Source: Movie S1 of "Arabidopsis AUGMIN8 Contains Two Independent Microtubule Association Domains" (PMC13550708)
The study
AUGMIN8 is the subunit thought to link the AUGMIN complex, which helps start new microtubules, to an existing microtubule. Plants have several versions, the QWRF proteins. The authors express fluorescently tagged whole proteins and fragments transiently in Nicotiana benthamiana leaf epidermal cells and film them by spinning disk confocal microscopy, to see how different parts of the protein affect where it goes.

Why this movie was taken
It follows one fragment over time, QWRF8 (also called AUG8) amino acids 201–644, which lacks the first 200 amino acids. It is fused to mNEON (green) and driven by the strong 35S promoter. The same living, non-mitotic cell expresses mScarlet-TUB1, a tubulin marker for microtubules (magenta). Three panels show the same field: left, QWRF8 fragment; middle, microtubules; right, merge. Images were taken every 3 s for 1 min (21 frames). Scale bar 10 µm.

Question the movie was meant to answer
How is this QWRF8 fragment distributed in the cell, how does it behave over time, and what is its relation, if any, to the microtubules?

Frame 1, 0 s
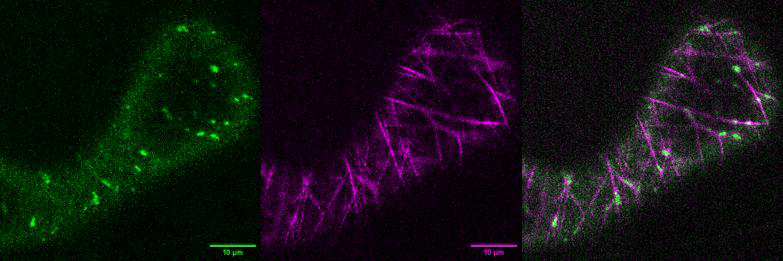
The cell is a living leaf epidermal cell, with a rounded lobe and a narrower neck, whose cortical microtubules lie in a thin layer of cytoplasm beneath the plasma membrane. In interphase plant cells these microtubules help guide cellulose deposition and so cell shape; many new ones arise on existing ones, where augmin recruits γ-tubulin complexes. AUGMIN8 is thought to attach augmin to the older microtubule. In human augmin the positively charged, disordered N-terminus of the equivalent subunit is essential for that binding, although a neighbouring subunit also contributes and the fly version lacks the charge (PMC12373997). Removing the first 200 residues therefore asks what targeting remains in the rest of the protein.

At the start, mScarlet-TUB1 shows an intact array, crosswise in the neck and more mixed in the lobe. The fragment does not coat these filaments evenly. It is partly diffuse, probably as a cytosolic pool, and partly concentrated in bright bodies of roughly 1–2 µm, some elongated. Several lie on or beside microtubules: two sit near the corner end of the long filament that crosses the lobe, and another caps the visible end of a filament in the upper lobe. Others have no clear microtubule beneath them. They could be condensates, overexpression aggregates or organelle-associated protein. One frame cannot separate attachment from chance overlap; shared or independent movement will be the test.

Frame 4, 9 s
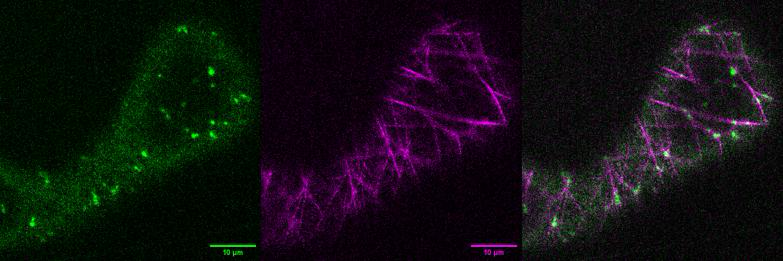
The fragment's bodies behave as two populations: most are held in place at the cortex, while a few creep. The pair near the corner end of the long lobe filament keeps its position as that microtubule stays put, and several bodies on neck microtubules are similarly fixed. This persistence fits tethering, but because the microtubules barely move either, it cannot yet exclude anchoring to another cortical structure.

Two bodies move step by step, and both moves bring them along or onto microtubules. One near the lower edge of the lobe slides about 1.5 µm away from its nearly stationary neighbour and ends on a tubulin-bright spot where two filaments meet. In the neck, an elongated body that lies along an oblique filament at 0 s travels about 2.6 µm in that filament's direction, until at 9 s it meets a spot already sitting at the cell edge. Movement at about 0.15–0.3 µm/s is slower than typical fast organelle streaming but far faster than the slow drift of the whole cell (about 0.02 µm/s). The bodies may slide along the microtubule or follow its end, but drift with actin-driven cytoplasm or an organelle would look the same over four frames. The diffuse pool persists, and the long microtubules show no clear growth or loss.

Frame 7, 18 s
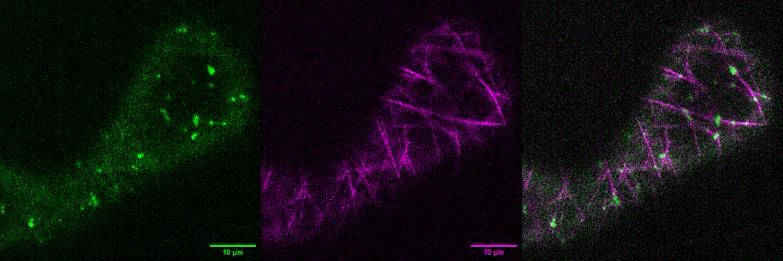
The fragment's bodies now separate more clearly into held and mobile ones. In the lower lobe the pair changes roles. The body that crept earlier stays on the meeting point of two filaments, while its neighbour, until now almost stationary and without a microtubule beneath it, changes shape at 15 s and is gone by 18 s. A body of similar brightness appears about 4 µm further in, beside the long microtubule. If it is the same one, it covered at least 1.4 µm/s with no clear microtubule along its path. Actomyosin-driven transport, directly or by flow, is a likely explanation, though actin is unlabelled; microtubule growth alone would be too slow.

Meanwhile the corner pair on the long microtubule and the body capping a filament in the upper lobe hold their positions, which fits local tethering. The newcomer's overlap shows only proximity so far.

In the neck, the moving body is lost by 12 s and leaves the dimmer edge spot it had met, and a body near the neck's upper edge fades by 15 s although its microtubules remain. A band rich in tubulin, faintly enriched in the fragment too, appears across the neck base at 12–15 s with a small body at its end. It is probably a strand of thicker cytoplasm, although a shifted microtubule bundle is possible.

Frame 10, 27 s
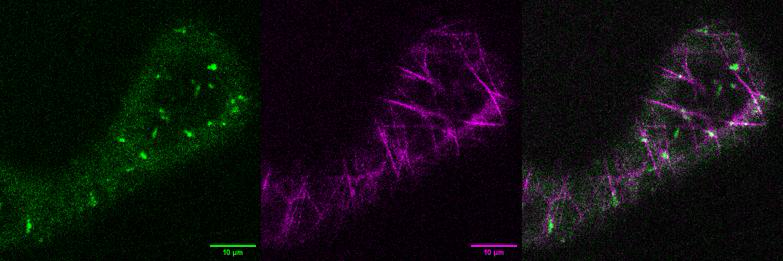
Some of the fragment's bodies keep changing place while others stay lodged at microtubules. The newcomer beside the long lobe microtubule is gone by 21 s, and a similar body appears about 3.5 µm away where no filament is visible. Its stop was therefore a brief pause or chance overlap. By 24–27 s smaller or elongated bodies occupy new places in the lobe, but 3 s sampling cannot link each to its origin. Actin-driven streaming still fits this best.

The corner pair on the same microtubule does not move, so whatever holds it is local. Another body appears at 21 s on an oblique microtubule at the lobe's base and stays within about 1 µm through 27 s, consistent with capture. The body at the meeting point of two lower filaments, which crept onto it during the first seconds, moves a further 0.9 µm or so, and the tubulin-rich patch beneath it seems to shift similarly, hinting at shared movement.

Tubulin haze thickens in the lobe corner at 27 s, with little change in the diffuse fragment there. This is probably unpolymerised tubulin in moving cytoplasm rather than new microtubules, and it resembles the tubulin-rich band that still crosses the neck base.

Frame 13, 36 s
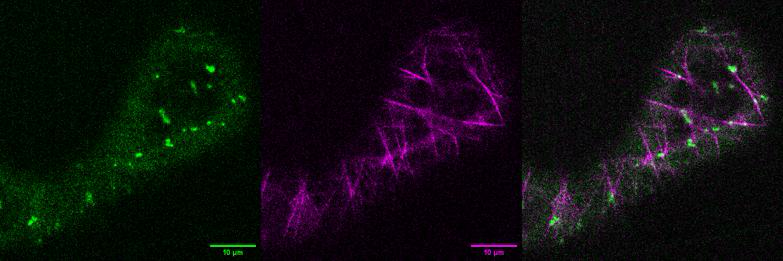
Cytoplasmic streaming is probably carrying a train of the fragment's bodies along the lower edge of the lobe, past others that stay put. At 30 s several line up from the lobe corner toward the neck; by 36 s the group has shifted neckward, mostly in steps of about 2.5–4 µm per frame, roughly 1 µm/s, although individual identities are uncertain. The tubulin haze leaves the corner and thickens farther down the same route, supporting bulk cytoplasmic flow over transport along microtubules. In this tissue inert protein inclusions of similar size also move at about 1 µm/s with the flow, and many sit still outside it (PMC4591342).

The corner pair holds position as this traffic passes. One of its spots about doubles in signal at 33 s and is back to its former level by 36 s, as if a passing body overlay it without dislodging it. The body long held at the meeting point of two lower filaments is not so firm: after 30 s the train runs through its place, and by 36 s only a dim spot remains nearby.

On the long lobe microtubule, where a side filament meets it, a dim spot present from the start becomes a 5–6 µm rod by 33 s and shortens by 36 s. Its total signal more than doubles, so material was added, probably by a second body docking, and it did not merely stretch. A body at the lobe's base spreads along its microtubule at 30 s and is gone by 33 s while the filament remains, suggesting release or loss of focus.

Two lobe bodies with no visible microtubule also stay within about 1 µm, so immobility alone does not prove microtubule binding.

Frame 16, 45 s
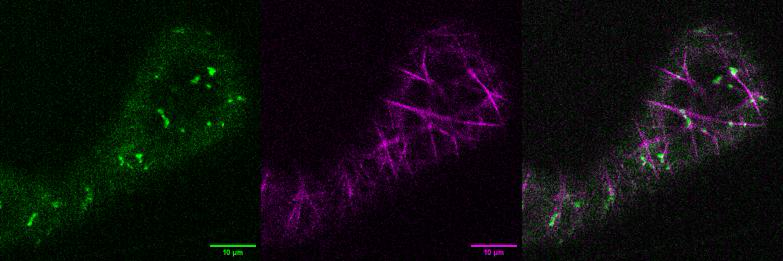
Streaming probably carries the train of fragment bodies to the base of the neck, where it stalls among crosswise microtubules. Between 36 and 39 s one or more bodies cover at least 3.6 µm (1.2 µm/s or more). By 42 s they are packed around a body that has sat on a filament there since the start, and by 45 s the group has spread again within a few micrometres. The newcomers could be captured by microtubules, slowed by crowded cytoplasm, or left behind as the flow weakens. The microtubule pattern there shifts too, perhaps from the same flow or a small focus change.

Two bodies next to each other behind the train behave differently: one leaves by 39 s, while the other, a dim spot on a short oblique filament, stays. That spot has been in place since 0 s, so it was not captured from the train; it shows that a body already lodged there can remain as its neighbour is carried off.

The rod on the long lobe microtubule keeps one end at that filament, at the spot occupied from the start, while its other end lies along the side filament at 39–42 s. By 45 s it has curved but is hardly shorter, and its signal is unchanged. Contact with two microtubules now seems likelier than drag by the flow. A body without a visible microtubule swings round by 45 s, its centre moving about 2 µm, as a loosely held one might.

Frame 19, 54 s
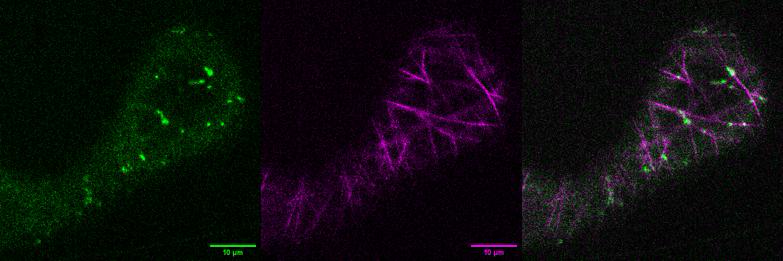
The fragment leaves one long-held site in the neck abruptly, while the established attachments in the lobe survive. The body at the far neck had stayed on its microtubules since 0 s and had become a rod; it is still there at 48 s, then vanishes by 51 s together with a mobile body nearby. Microtubules remain visible, and a faint spot a few micrometres away keeps its brightness, so a general loss of focus is unlikely. Release into streaming cytoplasm is the better guess. Dissolution is possible, but the diffuse pool there does not rise measurably.

At the neck base the train thins out. The long-standing body stays put, while other material forms a rod of roughly 3–4 µm along an oblique microtubule at 48–51 s, then appears as a compact body near its lower end by 54 s. Such reshaping suggests a deformable body or cluster with changing contacts.

The body on the long lobe microtubule keeps a steady two-part form from 48 to 54 s: a small part fixed on that filament, where the first dim spot lay, and a larger mass about 2.5 µm away along the side filament. Its length stays near 5 µm, which supports contact at two places. The corner pair and the upper filament's cap hold, whereas the body without a visible microtubule still pivots.

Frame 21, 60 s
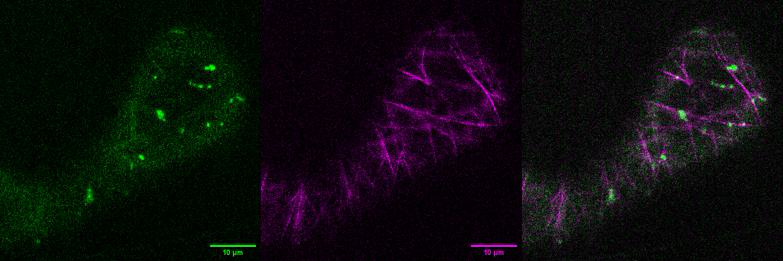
The fragment's bodies end the minute by gathering and pivoting while most keep their footholds. On the long lobe microtubule, the two-part body draws together and becomes a compact, rounder mass by 60 s, still on that filament. It goes from about 4.7 to 3.2 µm long and widens, with almost no change in total signal, so it compacts without losing material. In the neck, the body that has sat near the lower end of a crosswise microtubule since the start regains compactness: the small pieces beside it at 54 s give way to an elongated body by 57 s, which then shortens and is brighter than before. Coalescence of soft condensates or clustering of small organelles could explain both, but fusion is not resolved. The body at the neck base swings and swings back in place, as if held at one point, while the train's remaining neighbour fades.

The corner pair stays on its microtubule. The upper "cap" turns crosswise, and tubulin signal now seems to continue beyond it, so my claim that it marks a filament end is doubtful. The pivoting body and its fixed neighbour now form a row of beads about 4 µm long. A weak tubulin line is just visible beneath the row, so it could lie on a faint or slightly deeper microtubule, or on actin or ER.

Over the minute, the fragment never coats the array: it remains partly diffuse, with some bodies persistently microtubule-associated and others mobile.

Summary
In this leaf epidermal cell, cortical microtubules form a mostly lasting scaffold beneath the plasma membrane, while streaming cytoplasm probably moves material past them. The fragment, AUGMIN8 without its first 200 residues, is split between a diffuse, probably cytosolic pool and bright bodies of about 1–2 µm. At 0 s some bodies already overlap microtubules and others do not.

Two behaviours coexist. Eleven sites keep a body for most or all of the minute, once the slow shared drift of about 1.2 µm is allowed for. They include the pair at the corner end of the long lobe microtubule, the body at the top of the upper lobe filament, one at the neck base and one on a crosswise neck microtubule. Others creep, or apparently jump about 4 µm between images (15–18 s). From 30 to 42 s a train of bodies shifts along the lower lobe into the neck base at about 1 µm/s, behind a patch of tubulin-rich cytoplasm, then thins out by 54 s. Held bodies can also leave: one at a meeting point of two lower filaments goes as the train passes (30–36 s), and one in the far neck, present since 0 s, vanishes between 48 and 51 s. The main lobe microtubules persist throughout, so these movements do not require the array to reorganise.

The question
The movie answers partly. It shows clearly that the fragment is diffuse plus punctate and does not evenly coat microtubules (0, 18, 36, 45 and 60 s). Its bodies are heterogeneous: some stay, some move and some change shape. The lasting sites lie on or beside microtubules more than chance predicts. Nine of the eleven fall in roughly the brightest tenth of the cell for local tubulin signal, and moving the same sites a few micrometres removes most of the match. Short-lived bodies match less well. The corner pair is the best case, holding while the train passes. Association is therefore likely for some bodies but not general, since at least one lasting body has no clear microtubule and others move. Direct binding is unproven, because another cortical anchor, still cytoplasm or contact with an organelle could hold them. Inert protein inclusions in this tissue also include many that hardly move (PMC4591342). Without full-length protein for comparison, the movie cannot show what removing the N-terminus changed.

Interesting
First, bodies gain material and reshape. Where a side filament meets the long lobe microtubule, a dim spot more than doubles in signal at 30–36 s, then at 54–60 s compacts into a rounder mass with little change in total signal. They could be soft condensates or clusters of small organelles. I am confident of the gain and compaction but not of their cause. Photobleaching recovery, faster imaging, organelle markers and lower expression would help separate these possibilities.

Second, passing and held bodies coexist along the lower lobe at 30–42 s, and a corner spot returns to its former brightness after a body apparently passes over it. Local attachments may resist flow, though some give way. I am moderately confident. Filming with labelled actin, then depolymerising actin or microtubules separately, would test which moves and which holds them; mobile bodies should stop without actin, and corner bodies should loosen without microtubules.

Third, bodies in the upper lobe pivot and form a row of beads about 4 µm long by 57–60 s, with only a weak tubulin line beneath. They may lie on a faint microtubule, actin or ER. The row is clear, but its support is a guess. Actin and ER markers with z-stacks, compared with full-length protein, would show whether this is specific to the fragment.

